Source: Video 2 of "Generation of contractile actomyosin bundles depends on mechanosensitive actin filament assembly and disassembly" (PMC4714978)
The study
The authors use live imaging, photobleaching, photoactivation and laser ablation in human osteosarcoma (U2OS) cells to study how stress fibres (actin bundles) form and how actin behaves at the focal adhesions that anchor them. Dorsal stress fibres have a focal adhesion at one end; ventral stress fibres are contractile and have one at each end.

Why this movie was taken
It is a fluorescence recovery after photobleaching (FRAP) test of actin at focal adhesions of ventral stress fibres; Video 1 is the dorsal counterpart. The caption heading says ventral but its text says dorsal, probably a copying slip. Green is GFP-actin; no separate adhesion marker is described. Adhesions were bleached with a 488 nm laser at full power for 1 ms. Single panel, spinning disk confocal, no drug treatment mentioned. Stated duration 8.5 min, 46 frames; the methods give unequal intervals (500 ms just after bleaching, then 10 s), so exact frame times, and whether pre-bleach frames are included, are unsure. No scale bar or clock visible; bleached spots are not marked.

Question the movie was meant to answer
Does GFP-actin signal change at the bleached adhesions over time, and if so how fast and in what spatial pattern?

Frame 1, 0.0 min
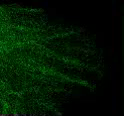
At the edge of this osteosarcoma cell, actin bundles run from the thicker cell interior out toward the margin, where focal adhesions would anchor them to the substrate. GFP-actin reports both filaments and unpolymerised monomer, so the bundles stand out as streaks against a diffuse haze that is strongest toward the cell body, where there is probably more cytoplasm and free monomer. Several bundles fan outward and end near the margin, the clearest of them brightening close to its outer end; a fainter rim of actin, probably thin lamella, extends beyond some of them. With no adhesion marker, I infer adhesions from these bundle ends.

In a ventral stress fibre, myosin II pulls on actin between two adhesions, and the adhesions carry that tension. Only one end of each bundle is in view, so this frame cannot show whether they are ventral or dorsal. The experiment asks whether actin at the adhesion is replaced. Bleaching silences GFP without removing the protein, so returning signal would mean that unbleached actin has arrived, by filament assembly at the adhesion, by exchange along the bundle or, most quickly, by monomer diffusion.

No bundle end shows a distinct bleached gap, so whether this is before or just after the pulse remains open.

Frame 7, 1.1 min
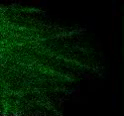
The adhesion end of the clearest bundle has just been bleached. Through 0.9 min its outer tip stayed bright and in place, as expected for a bundle held at an anchored adhesion; then, within one frame, GFP-actin there fell to near background. The inner part of the same bundle stayed lit and in position, and the neighbouring bundles kept their outer ends. Loss this sudden and local fits the laser pulse. Had the adhesion let go, a bundle under myosin tension should have recoiled inward, and disassembly would probably have dimmed it over several frames. The actin is therefore probably still there, only dark. This settles the earlier question: the opening frames are pre-bleach.

No return is visible yet at the tip. Unbleached monomer should diffuse in within seconds, but this thin margin holds little of it, so visible recovery will probably depend on actin being incorporated into filaments at the adhesion or carried along the bundle.

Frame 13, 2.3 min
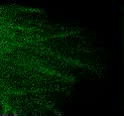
The bleached adhesion end has not yet regained visible GFP-actin. From 1.3 to 2.3 min the outer stretch of the bundle stays within a few per cent of its starting level, and most of the thin lamella around it is dark as well. The visible bundle now stops at the edge of the bleached area; the end that stands out there is unbleached actin just inside that edge, not the original tip.

Neither monomer diffusion nor filament assembly has therefore brought in enough unbleached actin to detect, although compression flattens very weak signal and could hide a trace. The methods describe half-second intervals just after the pulse, so these frames may cover only seconds; the dark period alone does not prove slow turnover.

The brighter inner segment and the patch beside the bleach edge hold their positions, and the neighbouring bundles keep their ends. That supports bleaching on an intact anchor rather than adhesion release, which should have let a tensed bundle recoil. No bright front enters the dark stretch from either side.

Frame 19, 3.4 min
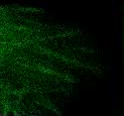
The bleached adhesion end is still dark for most of this minute, and the first trace of GFP-actin appears only at 3.4 min. Through 3.2 min the outer stretch remains within a few per cent of its starting level. At 3.4 min it rises just above that floor, to under a tenth of its original signal, and the trace is not concentrated along the line of the bundle.

A faint, unstructured return fits unbleached monomer or thin lamellar actin entering the area better than filaments being rebuilt at the adhesion. It is close to the detection limit, so this is a weak preference. Because frames after the pulse were probably taken at short and changing intervals, the length of the dark period cannot be read as a turnover time.

The inner segment and the patch at the bleach edge keep their places, with no dark gap moving inward and no bright spot at the former tip. The adhesion probably still anchors the fibre, whose bleached filaments appear to have exchanged little so far.

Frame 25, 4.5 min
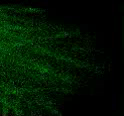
A faint haze of GFP-actin is returning across the bleached area, while the fibre itself is hardly rebuilt. From 3.4 to 3.8 min the outer stretch climbs to about one seventh of the signal it lost, then holds there to 4.5 min. The gain lies almost as much beside the bundle line as on it, and only a shallow, inconstant streak can be made out; the original tip does not stand out.

Unbleached monomer entering the margin, or turnover of the thin lamellar network, would produce this pattern. The haze beside the bundle has regained a larger share of its starting level than the bundle has, so the fibre's darkened actin is probably still held in filaments that exchange more slowly than their surroundings.

The outer patch beside the bleach edge has not moved, and the broader inner segment shifts by no more than its usual wander. No bright band grows from the former tip. The fibre keeps its line without recoil, as expected if its adhesion still holds.

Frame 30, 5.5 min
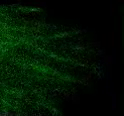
Filamentous GFP-actin is probably beginning to return to the bleached end of the fibre. Until 4.9 min the signal there stays a flat haze; from 5.1 to 5.5 min a narrow streak rises out of it along the bundle, and by 5.5 min the stretch has regained about a quarter of what it lost. Unbleached bundles do not brighten in the same way, so focus or sharpness is an unlikely cause. A streak confined to the bundle means that unbleached actin is being held there, presumably in filaments, and not only diffusing past.

The streak comes up along most of the bleached stretch and is weakest at its outermost end. Insertion confined to the adhesion should make the tip lead, so exchange along the fibre fits better at this stage. In other stress fibres, bleached actin also recovers uniformly over minutes (PMC9639824).

The inner bright segment spreads slightly inward, a change still near its frame-to-frame wander. The fibre keeps its outer line, so its adhesion probably holds.

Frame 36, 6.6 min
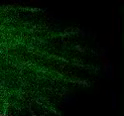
The bleached end of the fibre regains GFP-actin fastest in this interval, rising from about a quarter of its lost signal at 5.7 to 6.0 min to about half by 6.4 min. From 6.2 min a distinct spot lies just inside the former tip, and by 6.6 min a clear streak centred on the original bundle line joins it to the interior. Unbleached bundles do not brighten, so filaments here are probably taking up unbleached actin.

The spot recovers slightly ahead of the stretch behind it, which makes some assembly near the adhesion plausible, but the whole stretch gains and the extreme end lags. Exchange along the fibre must therefore contribute too.

The unbleached patch beside the bleach edge, fixed until 5.5 min, now lies about one bundle width farther inward. This suggests actin moving away from the adhesion, although one patch may have faded as another appeared. The outer end has not followed, so the anchor probably holds. Uneven frame intervals could exaggerate the apparent burst.

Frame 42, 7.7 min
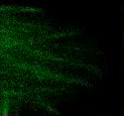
The bleached adhesion end holds the GFP-actin it has regained, at roughly 40 to 50 per cent of what it lost, with a slight dip near 7.2 min and no lasting gain. A clear streak follows the original bundle line to the tip. Unbleached parts of the cell are dimming over the same frames, so a steady level probably conceals some continued uptake.

The fibre's inner segment keeps losing prominence, so signal is more evenly spread along the fibre than before. Imaging bleach, loss of cytoplasmic signal or redistribution of actin could each contribute.

The inner parts of this fibre and its neighbour also shift sideways together, by about half a bundle width, while their outer ends stay almost in place. The bundle on the opposite side of the fan does not move, so this is probably not stage drift: the fibres seem to pivot about anchored ends as the interior network rearranges, although recruitment along one side would look similar. No bright band advances inward from the tip, so exchange along the stretch remains the simpler account of recovery.

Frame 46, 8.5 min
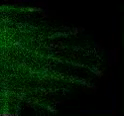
The bleached adhesion end keeps about half of its lost GFP-actin to the end of the movie, as a streak that reaches the former tip. The rest of the cell continues to dim, so the true exchanged fraction is probably higher. The neighbouring bundle's outer part brightens modestly in these last frames, so this fibre is not alone in gaining or holding actin near the margin.

Across the movie, recovery is substantial but incomplete, and some darkened actin probably remains in long-lived filaments. Dorsal stress fibres are known to elongate from their adhesions (PMC3718327), which should fill the tip first and push the dark stretch inward. Here the tip never becomes an advancing band, and the bleached stretch fills fairly evenly with its extreme end lagging. Unbleached actin farther in has nevertheless moved inward, so flow from the adhesion with some assembly there remains possible alongside exchange. That flow means recovery alone cannot identify the fibre as ventral. The outer end is still in place, as expected of an intact anchor.

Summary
Stress fibres in this osteosarcoma cell run from the interior toward the margin, where focal adhesions presumably anchor their outer ends; no adhesion marker confirms this, and only one end of each fibre is in view. Before bleaching (0.0 to 0.9 min) the clearest fibre carries bright GFP-actin to its tip. At 1.1 min its outer stretch falls to a few per cent of that level within one frame, without recoil, as expected of bleached actin on an intact anchor. It stays dark to 3.2 min. A faint haze then returns across the area (3.4 to 4.9 min), a narrow streak rises along the fibre from about 5.1 min, and signal climbs to about half of what was lost by 6.4 min, where it stays while the rest of the cell dims. Unbleached actin therefore probably enters filaments there. Farther in, actin patches on the fibre move inward late in the movie, while the outer end stays put.

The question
Partly answered. GFP-actin at the bleached end falls abruptly, returns first as haze and then along the fibre, and reaches about half of the lost signal, more if imaging bleach is allowed for. The bleached stretch fills fairly evenly; a spot near the tip leads slightly at 6.2 to 6.6 min, the extreme end lags, and no bright band grows inward. Exchange along the fibre fits best, as reported for actin in other stress fibres (PMC9639824), with some assembly near the adhesion possible. A rate cannot be given: unbleached structures barely change between frames before about 3 min and rearrange several times faster per frame later, and Video 1 behaves the same way, so the early frames were probably taken closer together. The dorsal fibre of Video 1 also regains roughly 60 per cent, fairly evenly, with clear inward movement, so recovery in these two movies does not by itself separate ventral from dorsal fibres.

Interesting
1. The bundle along the cell's lateral edge brightens by about a sixth, mostly after 6.8 min, while the haze beside it loses over a third. It may be recruiting actin or thickening under tension. Confidence is moderate; focus could contribute. Myosin light chain imaging, or laser cutting to measure recoil, would test this.

2. The outer part of the neighbouring bundle dims to about 5.5 min and then returns to near its starting level by 8.5 min, although its inner half keeps fading. Actin may be aligning into its outer end, or its adhesion may be strengthening. Confidence is low, since the bundle also shifts sideways. Paxillin with GFP-actin would show whether the adhesion grows.

3. An unbleached patch beside the bleach edge stays fixed to 5.5 min and then lies more than one bundle width farther inward by the end, while the outer bundle on the opposite side of the fan shows almost no such movement. This suggests flow of actin away from the adhesion or contraction farther in. Confidence is moderate, because one patch may have faded as another appeared. Photoactivated actin stripes with an α-actinin marker would separate flow from exchange.

